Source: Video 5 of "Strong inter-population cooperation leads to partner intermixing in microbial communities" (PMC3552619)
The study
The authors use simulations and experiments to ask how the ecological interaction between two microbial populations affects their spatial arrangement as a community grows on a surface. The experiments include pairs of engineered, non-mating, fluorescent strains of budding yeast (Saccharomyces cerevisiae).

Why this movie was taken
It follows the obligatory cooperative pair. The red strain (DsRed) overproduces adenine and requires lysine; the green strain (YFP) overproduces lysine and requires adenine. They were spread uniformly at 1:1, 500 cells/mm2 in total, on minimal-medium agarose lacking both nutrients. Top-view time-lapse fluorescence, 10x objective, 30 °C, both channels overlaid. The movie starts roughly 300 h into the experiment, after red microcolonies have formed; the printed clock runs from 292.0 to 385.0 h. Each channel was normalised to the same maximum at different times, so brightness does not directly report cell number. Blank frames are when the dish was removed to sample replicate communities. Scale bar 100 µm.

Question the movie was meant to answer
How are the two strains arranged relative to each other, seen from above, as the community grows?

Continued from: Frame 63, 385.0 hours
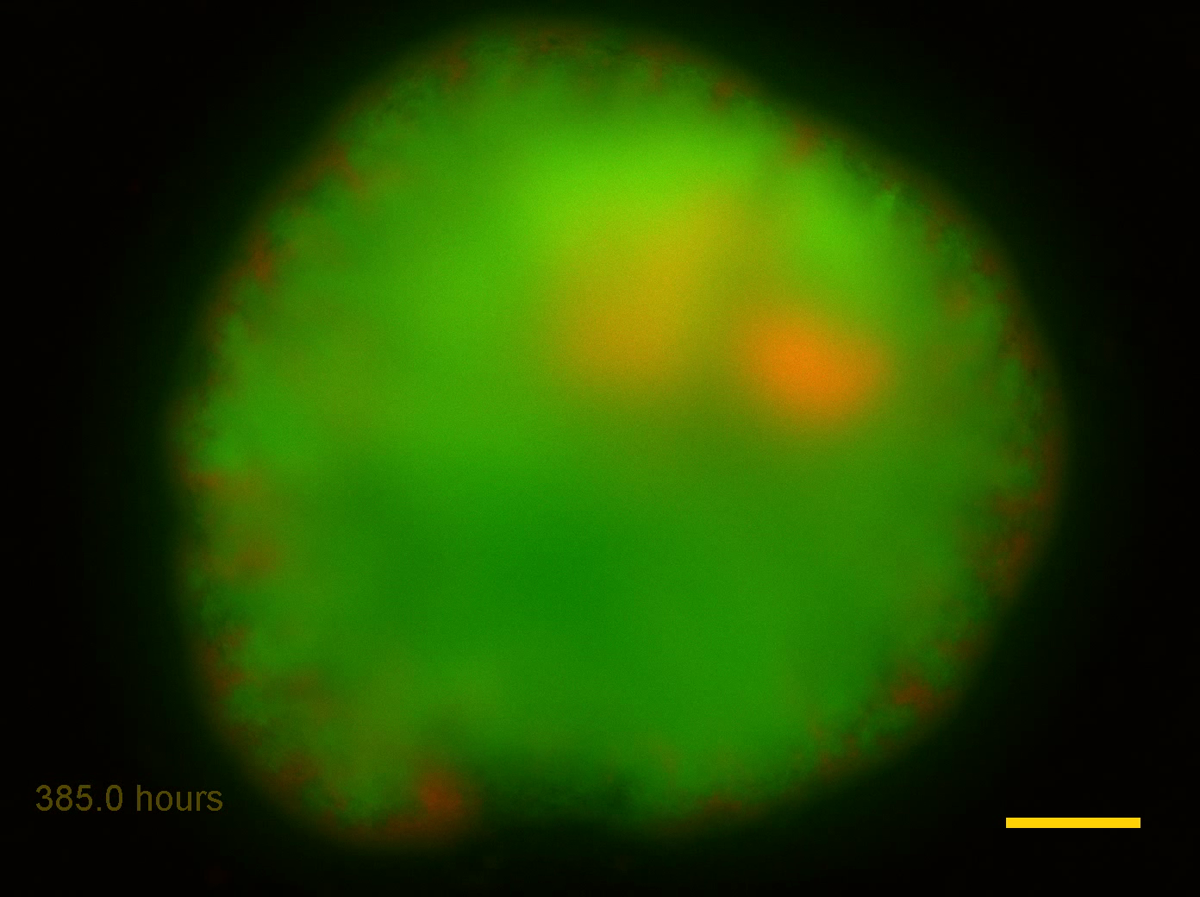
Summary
Two non-motile yeast strains grow by feeding each other: DsRed cells supply adenine, YFP cells supply lysine. Growth is therefore favoured where the partners are close, and daughters stay put or are pushed. At 292 h a DsRed microcolony about 140 by 170 µm carried two YFP patches. Through 313 h the patches grew proportionally faster and spread across the DsRed area, probably on top of it; a further jump at 316 h is partly refocusing. By 328 h they had merged into a nearly continuous cap with a DsRed rim. From 340 to 350.5 h that rim broke into small clusters separated by YFP cells, while a mostly YFP stretch lagged and became a notch. Mixed lobes closed its mouth between 364 and 377.5 h. After the second interruption rim clusters barely moved until 380.5 h, then expansion resumed; by 385 h the community was about 660 µm wide and growing by roughly 8 µm of width per hour. Most distant cells showed no clear expansion, but one small detached YFP clump grew. The blanks at 314.5 and 373 to 376 h mark dish removal.

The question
The movie answers partly. From above, the partners do not form lasting separate sectors. They start as coherent YFP patches on or within a DsRed colony (292 h), pass through a YFP cap with a DsRed border (328 h), and end with small DsRed clusters interleaved with YFP cells around most of the rim (350.5 and 385 h). The study's companion movies look different: competing strains of equal fitness keep broad single-strain domains, and in the one-way feeding pair YFP domes spread over DsRed cells, which remain as strips between them. The interior here looks mostly YFP, with two broad DsRed-rich patches. Mixing is thus clear at the rim, but a top view of a thick mound cannot separate interior mixing from layering, and normalisation prevents estimating strain ratios. Vertical sections of related three-strain communities show these cooperators intermixed (PMC3823188). This movie follows only one community.

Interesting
1. YFP-rich margins lagged: the notch floor advanced about half as far as the mixed fronts or less (340–364 h), and the lower margin stayed behind to 385 h. Adenine may limit expansion where DsRed cells are sparse. Fairly confident in the lag, moderately in the cause. Test: add adenine locally or throughout and see whether these margins catch up.

2. Static YFP clumps revived as the DsRed mass approached, and contact was not required: the lower clump tripled in area while the front was still closing in (316–328 h), and a detached clump grew from about 20 to 35 µm across between 328 and 349 h while still about 110 to 65 µm from the community's edge. Lone DsRed cells mostly stayed single until overrun; one carried on the rim probably divided after 340 h. Adenine may reach sparse YFP cells at a distance sooner than lysine reaches DsRed cells, or starved YFP cells may survive better. Fairly confident for YFP, weakly for the comparison because few cells were seen. Test: viability staining and timed rescue with each nutrient at set distances.

3. Two inner DsRed patches strengthened beside the closing notch (364–377.5 h), then diverged modestly by 385 h. DsRed cells may be multiplying near the mound's surface, with YFP cells later covering one patch. Low to moderate confidence, as focus contributes. Test: vertical cryosections of replicate communities sampled at these stages.

